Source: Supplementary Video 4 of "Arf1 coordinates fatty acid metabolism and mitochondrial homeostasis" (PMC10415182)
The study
The authors compare budding yeast carrying normal Arf1 with yeast carrying the temperature-sensitive mutant arf1-11 (three amino acid substitutions), and ask what Arf1 does for mitochondria and for fatty acid metabolism.

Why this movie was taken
It is one of a set covering normal and mutant Arf1 at 23 °C and 37 °C. Here live yeast express the mutant protein yArf1-11 fused to GFP, and were shifted to 37 °C for 30 min before imaging. Green is taken to be yArf1-11–GFP and magenta the mitochondrial protein Tom70–mCherry; the colours are not stated in the caption. Single merged view. The first and last frames show different groups of cells, so the file probably joins more than one clip. Authors' arrows: yellow for fusion, white for fission. The methods give 2 min of sequential imaging per movie on a fluorescence microscope; the frame interval is not stated. Many frames are repeats. No clock or scale bar is visible in the two frames seen.

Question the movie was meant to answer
Do mitochondria fuse or divide in these cells, how often, and where is the green signal relative to any such events?

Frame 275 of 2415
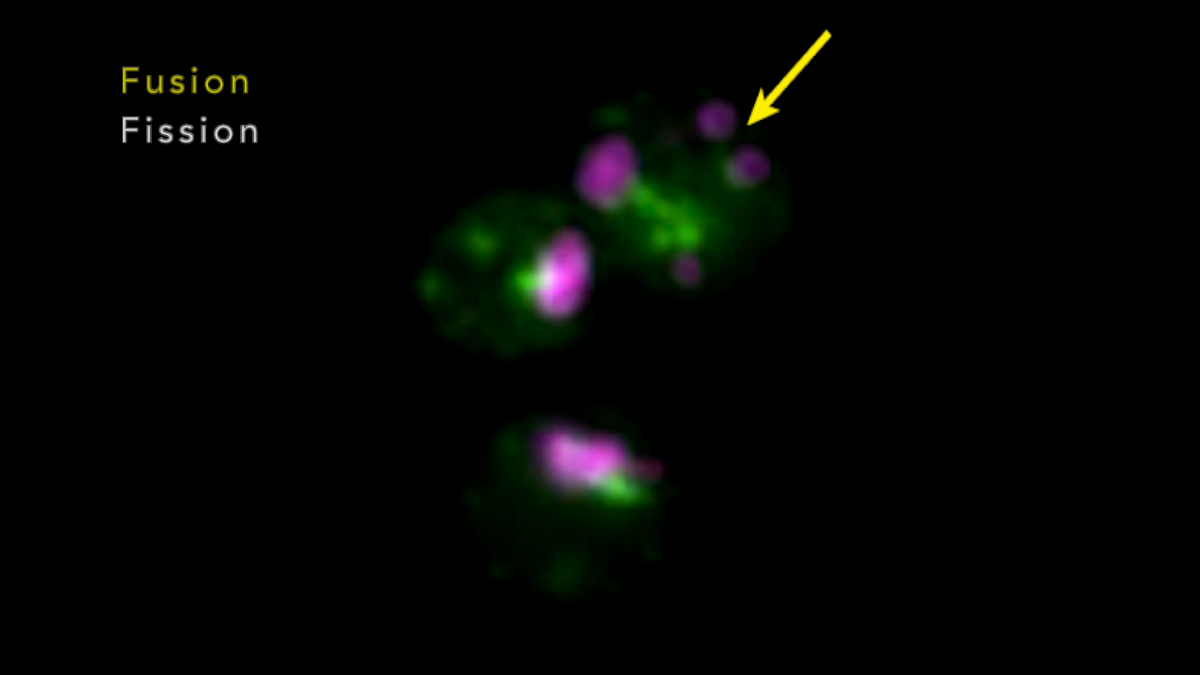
Budding yeast normally keep their mitochondria as a branched tubular network under the cell cortex, balanced by fusion (Fzo1 on the outer membrane, Mgm1 on the inner) and Dnm1-driven fission. Arf1 is best known at the Golgi, where its GTP-bound form inserts into the membrane and recruits COPI and other effectors; earlier work also links it to mitochondrial shape. This experiment asks whether mitochondria still fuse and divide when the cell carries arf1-11 at 37 °C, and whether the mutant protein sits where they do.

The network in these cells is not tubular. Tom70 marks one compact, rounded body in one cell, a lumpy cluster with a faint extension in another, and a large body plus three small spheres in the third. Such globules could reflect reduced fusion, excess fission or collapse of tubules, which one frame cannot separate. Arf1-11 is partly diffuse, but also concentrates in puncta and in larger patches, probably Golgi or aggregated membrane, several pressed against mitochondria. Overlap there shows proximity within the resolution of light, not necessarily binding. The authors' fusion arrow points to two small mitochondria that are still separate; one carries a little Arf1-11 on its edge, with none evident in the gap between them.

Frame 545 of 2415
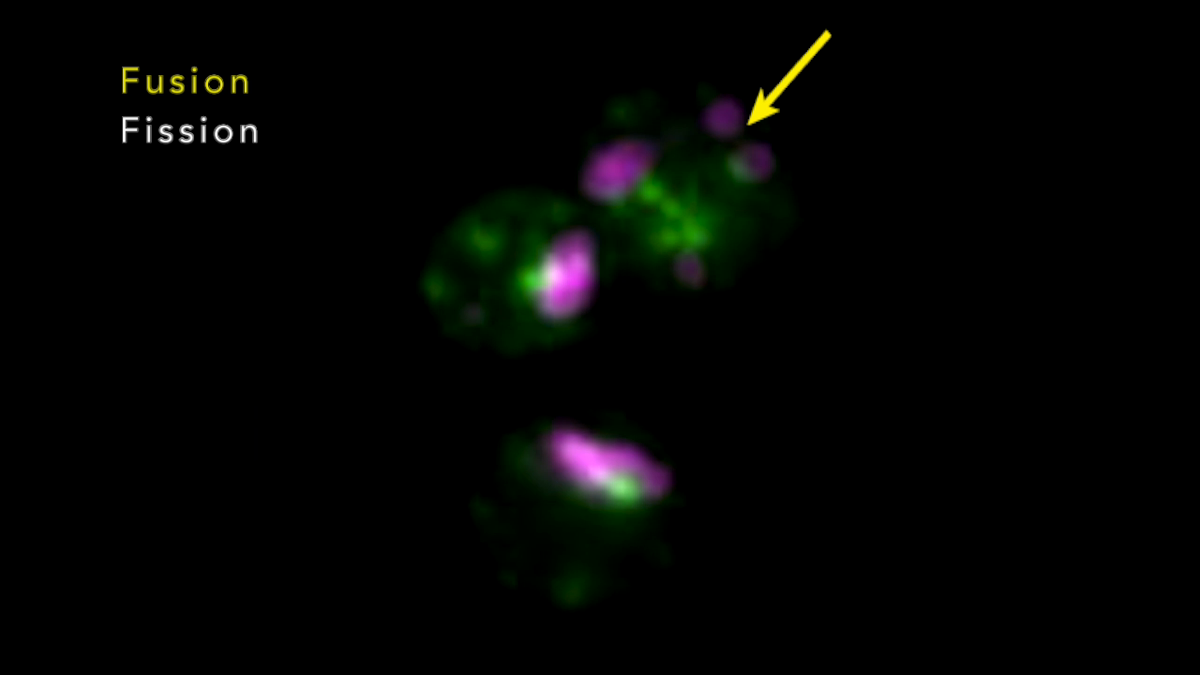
The mitochondria in these cells still change shape, but the pair the authors marked has not fused. The two small spheres drift a little closer and apart again, with a gap still between them, and the bright Arf1-11 spot remains on the edge of just one.

In the same cell, the large body stretches a tapered arm toward the upper sphere of the pair, overlapping a very faint Tom70 wisp that lay between them, then withdraws and leaves only a thin, dim strand. A tubule pulled out and thinned would look like this, so these globules are deformable and may be joined by threads near the detection limit; a thread moving through focus is the alternative.

In the lowest cell, the lumpy Tom70 cluster becomes a smoother, longer rod and its faint extension now reads as part of the body. That could be a tubule being drawn out, a small neighbour merging, or the organelle tilting into focus. A faint Tom70 speck becomes clearer in the third cell, probably by entering focus, since nothing is seen splitting off.

The main Arf1-11 patches keep their positions beside mitochondria, suggesting lasting contact or trapped membrane rather than brief recruitment to an event.

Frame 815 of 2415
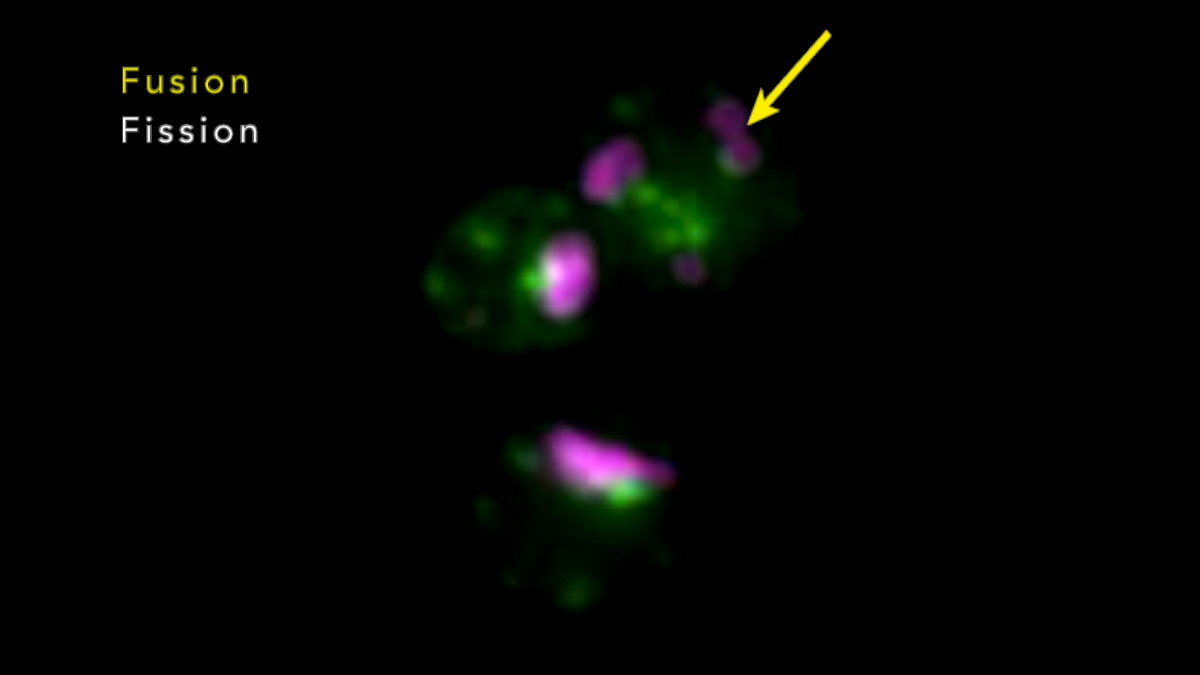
The marked pair of mitochondria has now come into contact, the first step that fusion requires. The sphere carrying Arf1-11 does most of the moving. The two bodies touch and part at least twice before the contact lasts and the neck thickens, which would suit reversible tethering ahead of a firmer join. Two lobes with a waist remain, so this could be docking or early outer-membrane fusion. In yeast, Fzo1 on opposing membranes tethers mitochondria and uses GTP to drive that merger, and Mgm1 then joins the inner membranes. Tom70 sits on the outer membrane and cannot report inner-membrane or matrix mixing; two spheres merely overlapping within the blur would also look joined.

Arf1-11 stays on the moving sphere's side facing away from the junction, with no peak where they meet. Contact therefore does not seem to need a concentrated patch there, though a few molecules would escape detection.

The dim Tom70 strand from the large body toward the upper sphere thins and parts early in the interval, and its remnant shrinks against that sphere. This is a possible division of a very thin tubule, but the strand is so faint that loss of focus could also hide it. In the lowest cell, the rod tapers at one end while Arf1-11 stays along its flank; nothing detaches.

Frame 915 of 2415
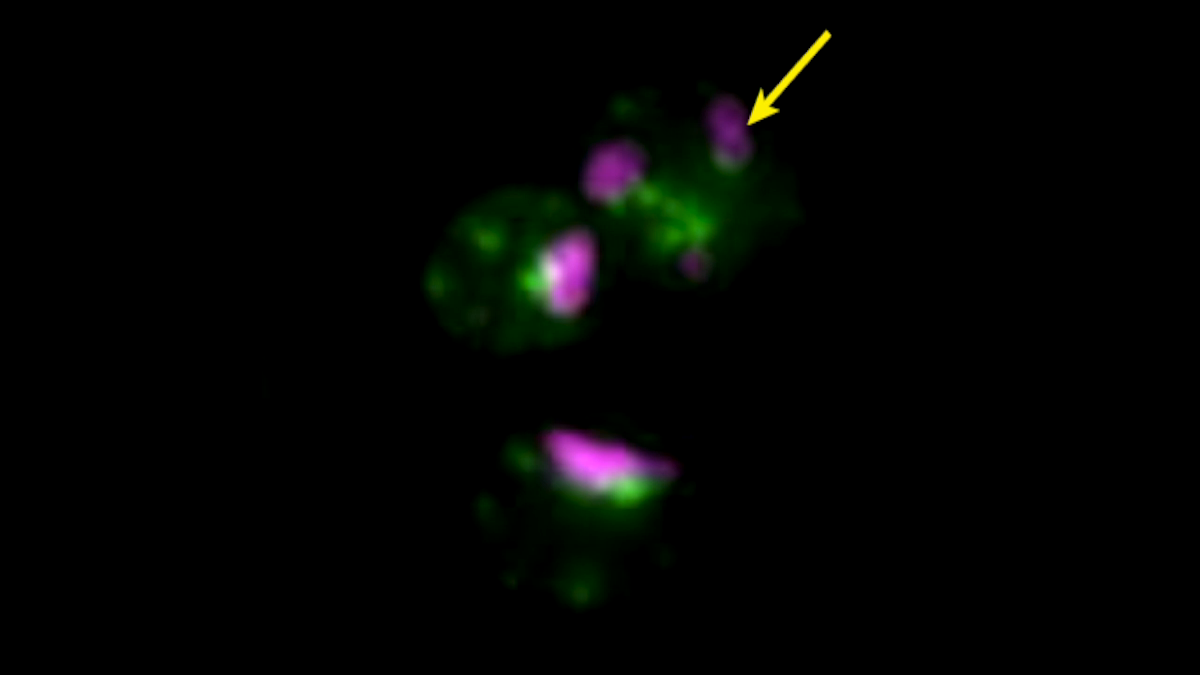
The marked pair of mitochondria has probably gone from docking to at least outer-membrane merger. The lower lobe swings into line with its partner, their centres draw about a fifth closer, and the waist fills until Tom70 outlines one short rod with only a faint dent. Tom70 is now brightest in the middle, where the gap used to be. Once Fzo1 has joined two outer membranes, Tom70 could spread across the junction and the neck could widen, as seen here. A merged rod would give one central peak after blurring, but so would two unfused spheres stacked over one another, and the rod has not rounded into one sphere, so the inner membranes may still be separate. If the rod later moves as one unit, fusion becomes more convincing.

Arf1-11 still caps the end farthest from the junction and does not shift toward it as the waist fills, which strengthens the view that merger needs no visible patch there.

Elsewhere, the large mitochondrion in the same cell rounds up again, while the other cells' mitochondria keep their Arf1-11 patches alongside. None divides.

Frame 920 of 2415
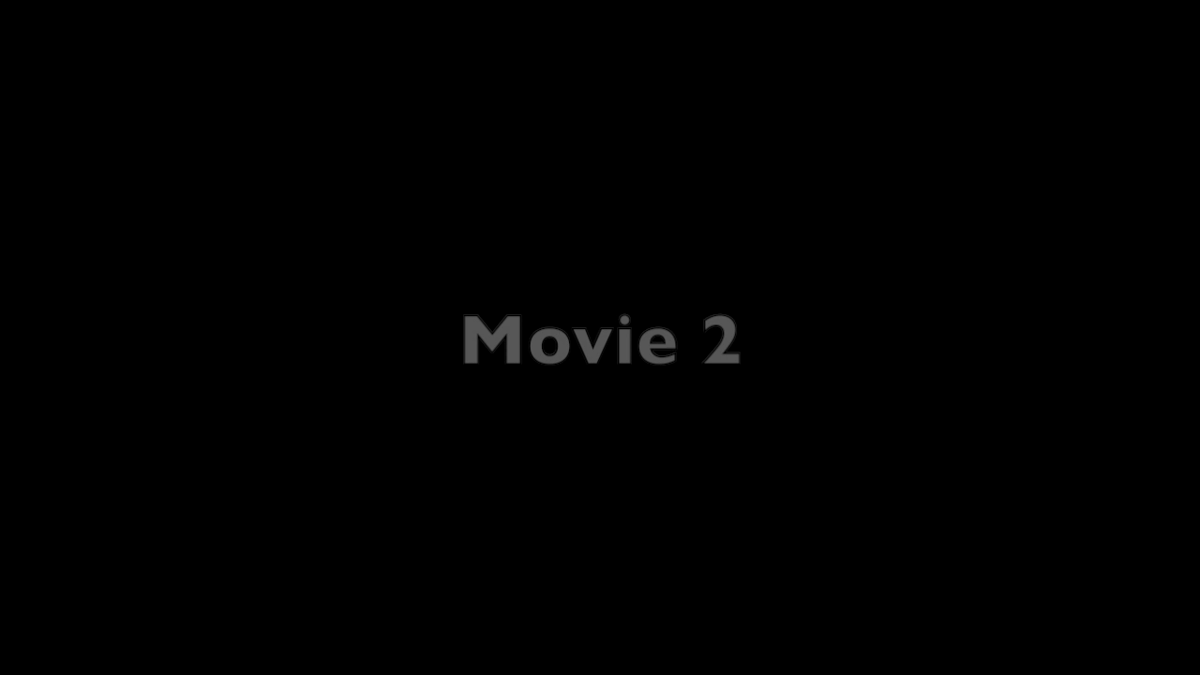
The cells show nothing new here: a title card ends the first recording and announces a second, so the mitochondria's disappearance is an edit, not a loss of Tom70 or of the organelles.

The marked pair therefore stays a probable fusion. The two mitochondria approached, touched and lost most of their waist, but the clip stops before the joined rod can be seen moving as one unit or rounding up, the test that would have separated merger from close overlap. If it was fusion, arf1-11 cells at 37 °C can still join at least outer membranes, and their globular mitochondria cannot be explained by a complete fusion block. One event gives no rate. The only hint of division was the dim strand that parted between the large body and the pair, which the authors did not mark and focus could explain.

The next clip probably shows other cells, so its mitochondria should be read as a fresh sample, asking again whether Arf1-11 lies at the site of any fusion or division.

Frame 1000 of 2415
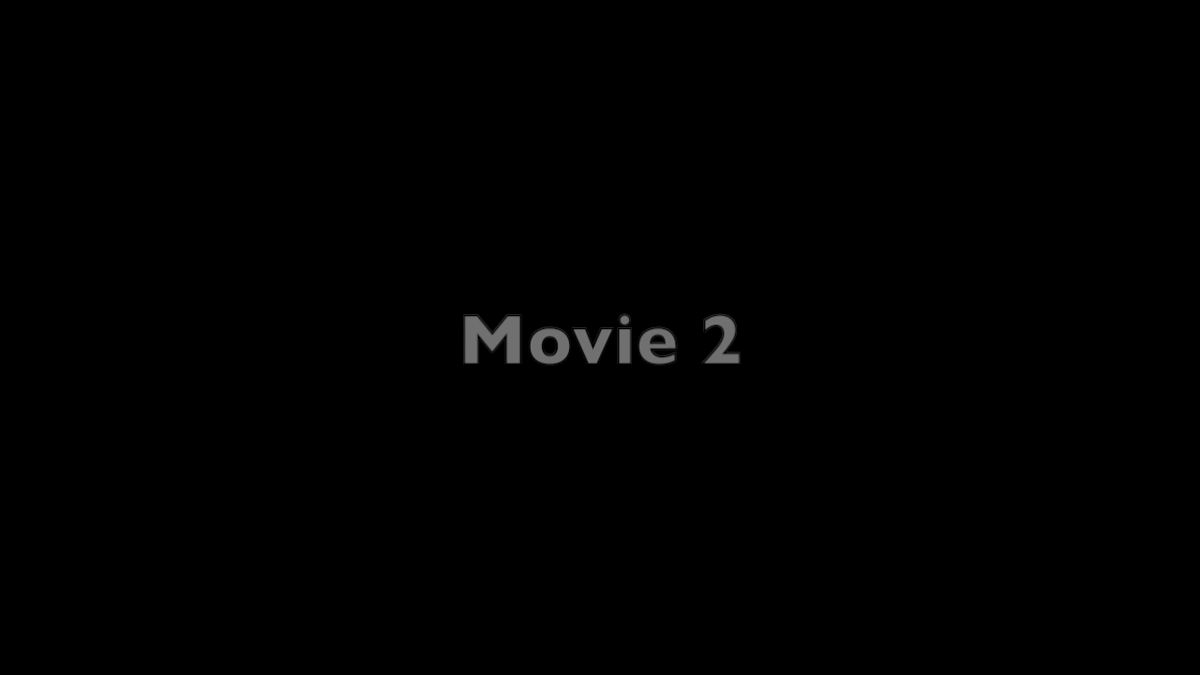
No cells are in view during this interval; only the title card for the second recording fades in and out, so neither Tom70 nor Arf1-11 can be followed and nothing is added to the evidence on fusion or fission. The card's length also says nothing about how much time passed for the yeast, because the two recordings need not be consecutive or come from the same culture.

The probable fusion in the first recording therefore stands as it was: contact and loss of the waist, without proof that the inner membranes joined. The second recording can test two points from it: whether globular mitochondria are common in arf1-11 cells at 37 °C, and whether Arf1-11 again sits on mitochondria but away from the junction. A clear division would add what is still missing, a sign that Dnm1-driven fission can work in these cells.

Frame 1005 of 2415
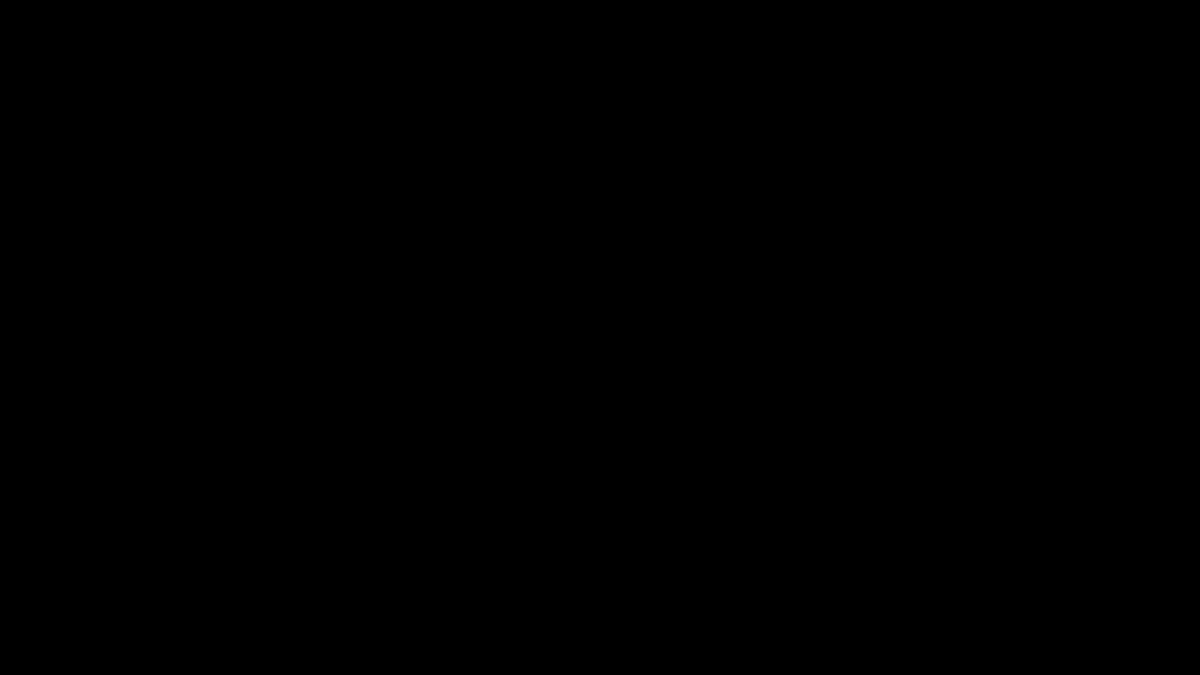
The yeast are still out of view: the title card has faded to a fully black frame with no Tom70 or Arf1-11 signal, even when brightened, so this is the edit between recordings and not a loss of fluorescence or of mitochondria. It adds nothing on fusion, fission or where Arf1-11 sits, and the probable fusion in the first recording remains the best-supported event so far. When cells reappear, their mitochondria need a new baseline, because neither their identity nor their time at 37 °C can be carried over from the first group.

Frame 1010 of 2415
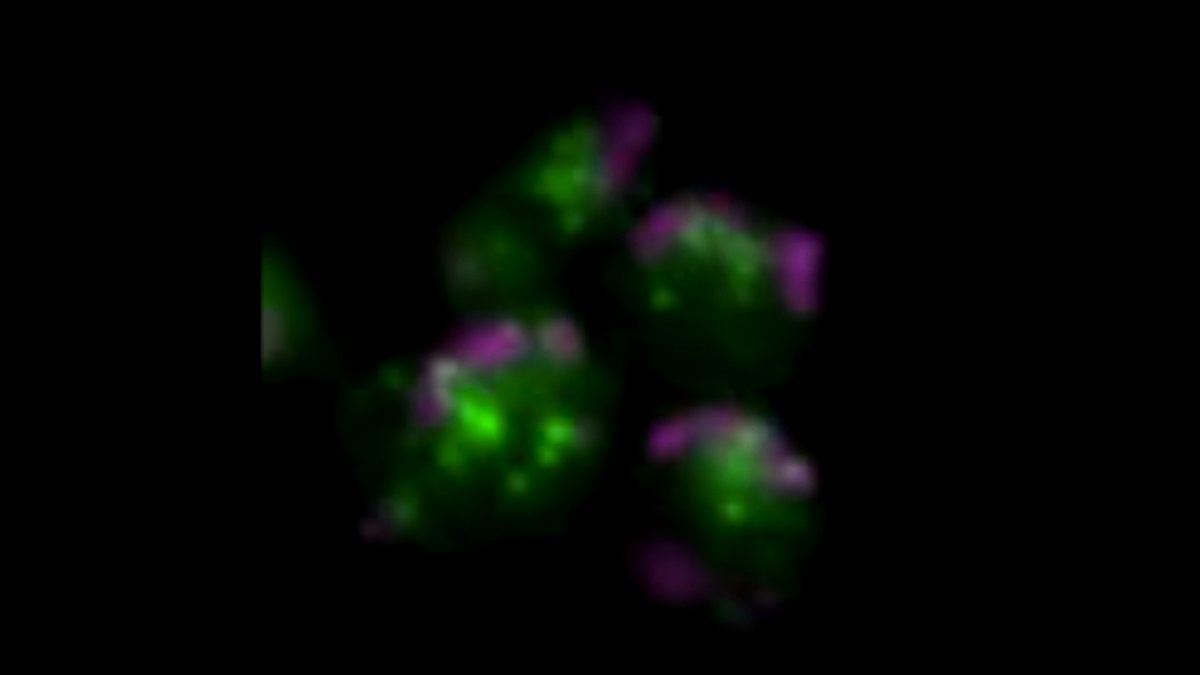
The second group of arf1-11 cells holds its mitochondria mostly as short rods and curved segments at the cell edge, so the compact globules of the first group are not the only form at 37 °C. Tom70 follows the cortex as broken arcs in the two cells on one side of the group. The large central cell has a rod, a small separate body beside it and a segment curving down its flank. Cortical attachment therefore probably persists, but no branched network is evident; tubules that leave the focal plane could also look like fragments.

Arf1-11 forms its brightest patches and puncta inside the central cell, probably Golgi or aggregated membrane, largely apart from the main rod. Elsewhere it overlaps stretches of the arcs, which shows proximity only. The narrow gap between the rod and its small neighbour has no bright Arf1-11 punctum and is worth following. This is a baseline: no fusion or fission can be read yet.

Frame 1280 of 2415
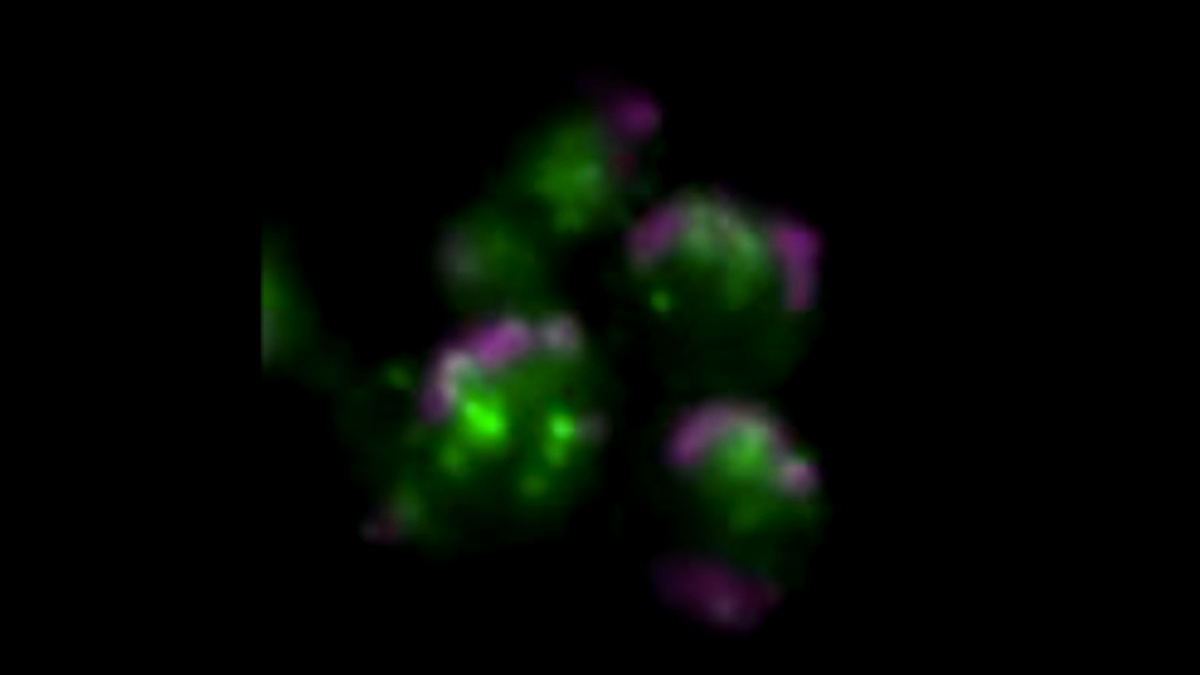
The mitochondria are being reshaped along the cortex, and the best new candidate for a joining event is at the lower end of the lower cell of the right-hand pair. A rounded Tom70 body and faint specks beside it give way early in the interval to one elongated body, which then persists. Fusion could do this, but so could a tubule sliding along the cortex or an already connected stretch rising into focus, because no approach and docking was seen. Faint Arf1-11 lies among the specks and later overlaps the body, so here, unlike in the first recording, it cannot be placed away from the possible junction.

In the uppermost cell, the rod keeps a rounded head while its inner part fades to a weak remnant. That may be thinning before division, or tilt out of focus; separation is not established. The central cell's rod and small neighbour remain apart, and its main Arf1-11 patches persist, consistent with stable membrane compartments.

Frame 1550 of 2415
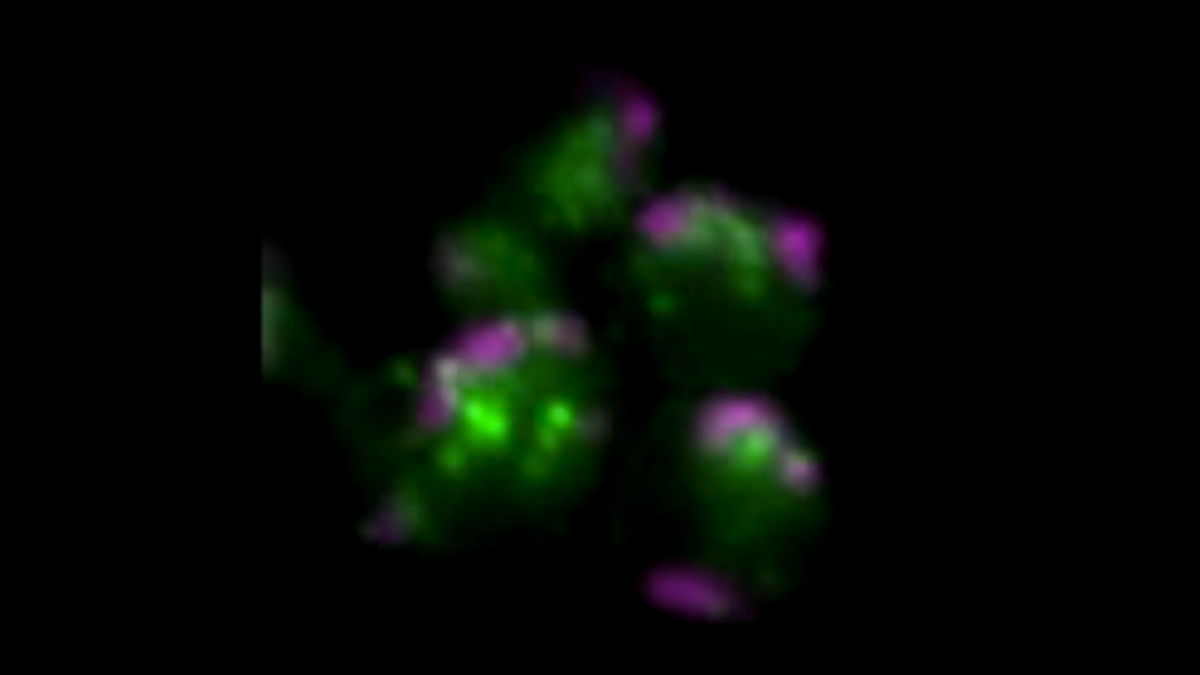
The mitochondria are mainly shortening and rounding, without clear division. In the lower cell of the right-hand pair, the cortical Tom70 arc draws back along the cell edge into a compact body at the top, gradually, with no fragment left behind and no loss of total Tom70. The upper cell's two segments also become stubbier. A tubule contracting or turning end-on would look like this, so globules need not arise by fission; in mammalian cells, depolarized mitochondria shorten into spheroids without dividing [PMC5762872]. The elongated body at the lower end persists as a narrower, sharper rod, but this still cannot tell fusion from a change of focus.

In the uppermost cell, the weak inner remnant again forms a continuous tail with the rounded head, which weakens the idea of thinning before division.

The central cell's small mitochondrion stretches beside the rod, and Arf1-11 strengthens on its rod-facing side. The Tom70 dip between the two fluctuates but ends no shallower than it began, so this is apposition with more Arf1-11 nearby, not progress toward merger. The bright Arf1-11 patches stay put.

